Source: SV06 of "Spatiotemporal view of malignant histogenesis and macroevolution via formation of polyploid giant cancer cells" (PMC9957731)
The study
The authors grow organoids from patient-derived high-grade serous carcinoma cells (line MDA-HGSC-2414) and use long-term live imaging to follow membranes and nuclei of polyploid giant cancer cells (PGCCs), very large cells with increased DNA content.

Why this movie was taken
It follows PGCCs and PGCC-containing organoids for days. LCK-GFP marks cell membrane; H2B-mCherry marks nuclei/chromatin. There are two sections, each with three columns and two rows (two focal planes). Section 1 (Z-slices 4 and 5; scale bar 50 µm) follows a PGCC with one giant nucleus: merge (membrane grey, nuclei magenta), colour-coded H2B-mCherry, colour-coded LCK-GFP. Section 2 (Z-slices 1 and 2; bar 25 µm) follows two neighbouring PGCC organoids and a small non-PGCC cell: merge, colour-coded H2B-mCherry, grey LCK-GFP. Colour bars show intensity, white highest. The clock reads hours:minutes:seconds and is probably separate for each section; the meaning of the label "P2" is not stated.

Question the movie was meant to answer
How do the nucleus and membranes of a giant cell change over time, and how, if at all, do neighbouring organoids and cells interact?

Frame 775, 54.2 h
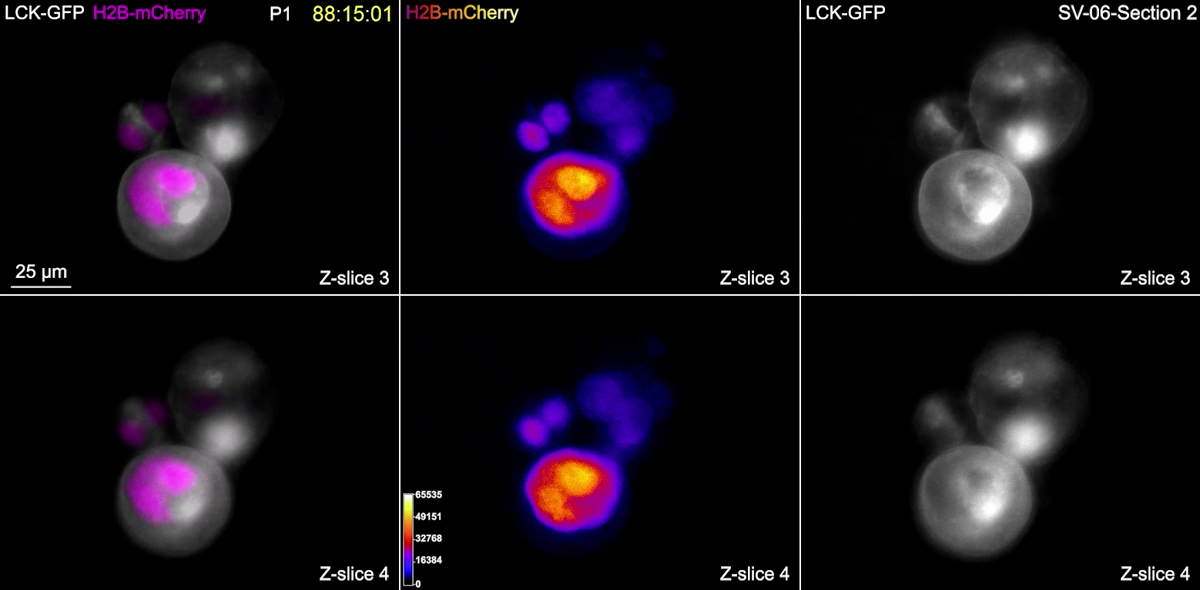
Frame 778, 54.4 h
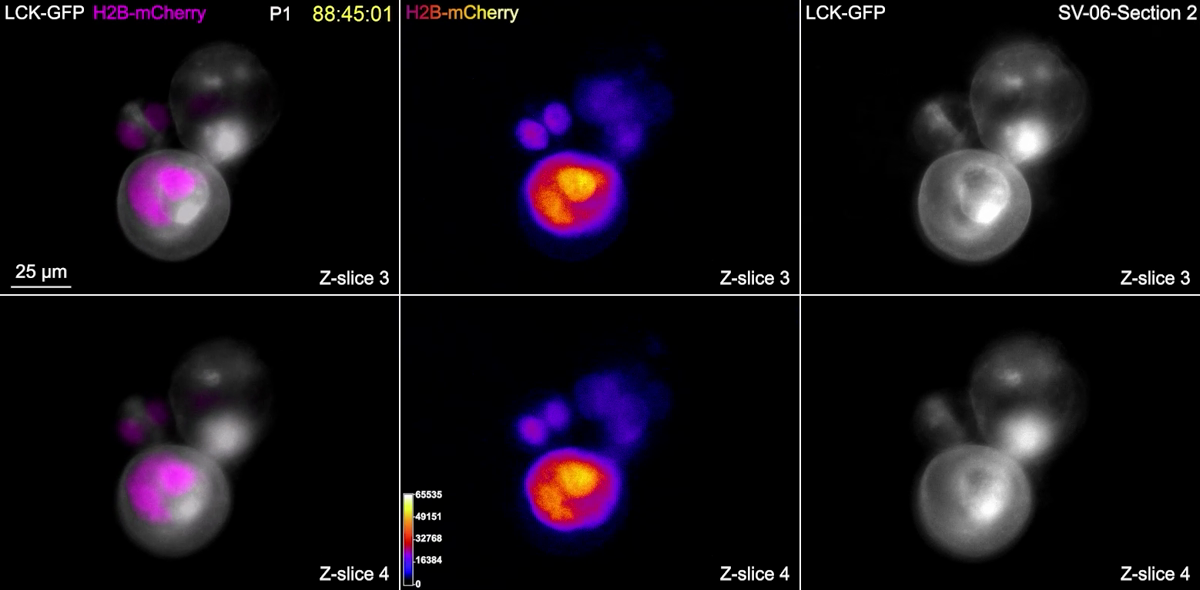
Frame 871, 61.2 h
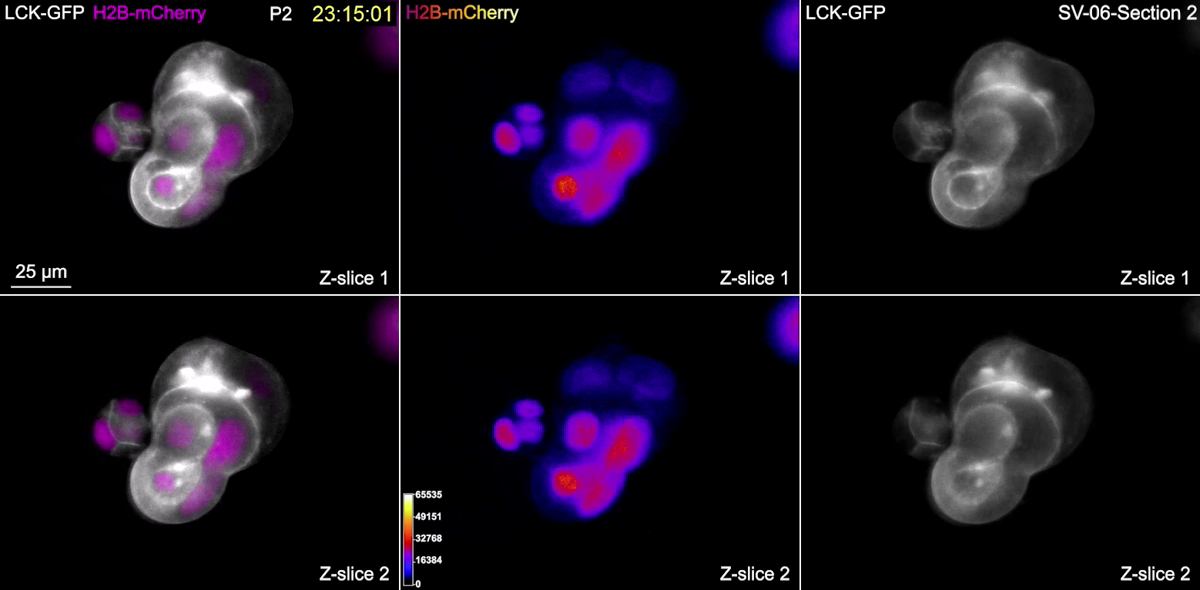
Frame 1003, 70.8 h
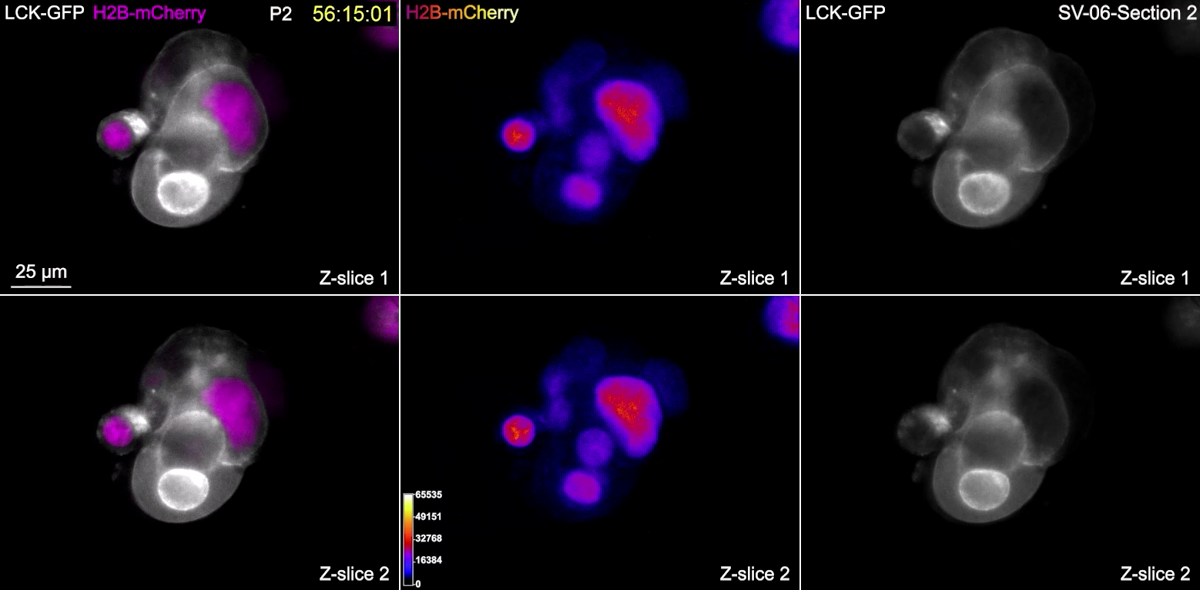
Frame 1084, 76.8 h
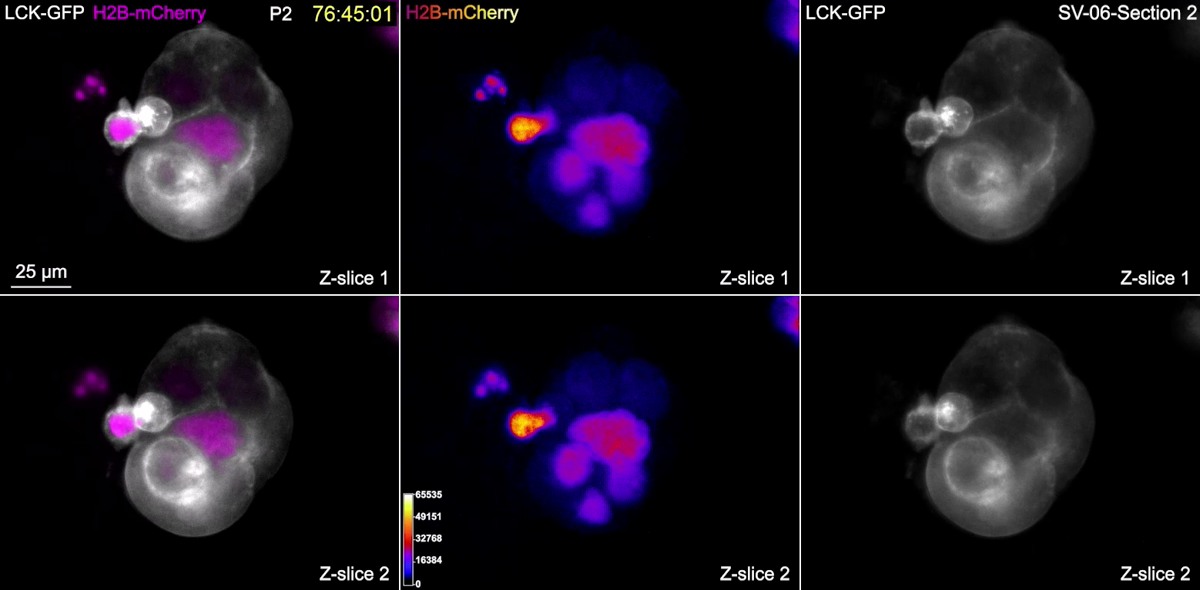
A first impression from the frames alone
A giant nucleus moves deep into a neighbour's territory and comes back. Seen: a smooth lobe indents the upper organoid from about 16:00, the brightest chromatin mass occupies the lobe by about 28:45, nearly spans the neighbour, then withdraws from about 59:45 until two dim nuclei sit together again. An LCK-GFP arc persists at the interface. Inference: reversible invagination resembling incomplete entosis between polyploid bodies. Caution on earlier reasoning: H2B is stably bound to chromatin, so distinct nuclear H2B levels alone do not exclude transient cytoplasmic continuity; the membrane arc is the stronger evidence.

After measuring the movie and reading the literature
Giant cancer cell enters neighbour, then partly withdraws
In one filmed pair, a giant cancer cell body pushed a membrane-bound lobe and its large nucleus into a neighbouring body, and more than a day later the nucleus moved partly back while the two stayed joined.

The decisive tests are missing. This file has no 3D volume, no second cytosolic colour and no inhibitor, so the cause of the movement and the integrity of the contact are untested. What follows is one pair.

Two bodies of polyploid giant cancer cells touch. The lower one (OGN-1) has a very bright giant nucleus; the upper one (OGN-2) has two dim nuclei. From about 15-16 h on the P2 clock OGN-1 pushes a smooth, membrane-bounded lobe into OGN-2. The giant nucleus follows between 22 and 25 h, squeezing through a neck and moving about 30 um. It lies as a crescent under the lobe membrane and creeps forward until about 58 h. Two neighbouring slices agree.

Between about 58 and 73 h, mostly after 62 h, the leading edge of the chromatin falls back about 16 um. On the joint axis it goes 0.44, 0.84, 0.63. So 'comes back' is right in direction and too strong in degree, and the nucleus never nearly spans the neighbour.

Is it a retracting invagination? Membrane segments stay on both flanks to the last frames, which speaks against wholesale fusion. But the arc apex blurs at 64-67 h. LCK signal comes to overlie the chromatin between 54 and 63 h, so turning out of plane may explain part of the retreat. Dimming H2B approaches the edge threshold. The exposed pole of OGN-1 grows by about 50%, yet the whole outline grows by about 25% and the pole began growing before the retreat. The LCK pole ratio does not equalise at the end but is unstable earlier. I put partial retraction at about 55% and rotation at about 30%.

The paper reports the entry as entosis ending in a nested structure (text and Fig. 5C). Panel f falls within the retreat by my time alignment, without comment on it. In SV03, the only other two-body entry seen, the pair stays nested in the frames viewed, so withdrawal is 1 of 2.

Escape of entotic cells is established: a review cites release of 12-18% of internalised cells in two lines. What remains new is a partial, delayed retreat of a giant nucleus and lobe in one polyploid pair. I judge it a new case of a known kind. It qualifies the endpoint of this one event, not nesting in general. A light-sheet volume with two cytosolic colours would decide between retraction, rotation and a transient opening.

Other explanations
1. Rotation or out-of-plane rearrangement of a nested pair explains much of the apparent retreat (about 30%). For: LCK signal inside the H2B zone rises from about 0.4-0.45 to 1.3-1.4 of its surround between 52 and 63 h in both slices, and the mass enlarges and dims. Against: the small cell and OGN-1's lower inner cell keep their places. It may combine with true retraction.

2. Fusion or membrane dissolution (about 10%). For: apex blur at 64-67 h; decellularization is reported by the paper in other bodies. Against: membrane lines on both flanks to the last frames; no equalisation of pole LCK late on. A small or brief opening is not excluded, and distinct H2B levels do not argue against it.

3. One body merely overlying the other (about 5%). Against: the nucleus squeezes through a neck and host contents are displaced.

4. As a cause of the retreat rather than a rival picture: mitotic entry of the giant nucleus. Its outline becomes jagged and LCK exclusion is lost, but the H2B texture measure falls and no metaphase-like figure is seen. Not supported, not excluded.

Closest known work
Nearest: PMC9957731 (source, opened, passages and Fig. 5): the same event; entry, nesting and membrane front reported as entosis. Left as new: only the partial retreat.

Nearest for the retreat: PMC10907354 (opened, passages), review citing release of 12-18% of internalised cells in MCF7 and MCF10A. Same: entry can be reversed. Differs: single cells, complete internalisation and release.

PMC7563411 (opened, passages): inner entotic cells may survive and escape.
PMC5624876 (opened, passages): release in some cases attributed to missing junctions.
PMC4091095 (opened, passages): invading cells bulge; mentions escape from host.
PMC6514079 (opened, passages): intestinal organoids migrate, rotate and fuse; ROCK inhibitor prevents fusion. Rotation there supports rival 1.

My 7 searches found no paper describing partial entry and partial retreat between two polyploid bodies; this is a limited search of titles and abstracts.

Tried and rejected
First script failed on an import. Neck width was unusable because the minimum often fell at the search limit. Position relative to the small cell jumped through threshold merging and changes in that cell, so it gives no drift-free confirmation of the retreat. Pole LCK ratio was unstable (1.2-3.2) and is only weak evidence. Exposed-pole growth is not specific, since the whole mask grows too. Mitosis by H2B texture not supported. Small forward surges at 38.75, about 43, 48.5, 52.25 and 57.75 h (amplitude 2-6 samples) were found on a fixed line without drift correction and are not claimed.

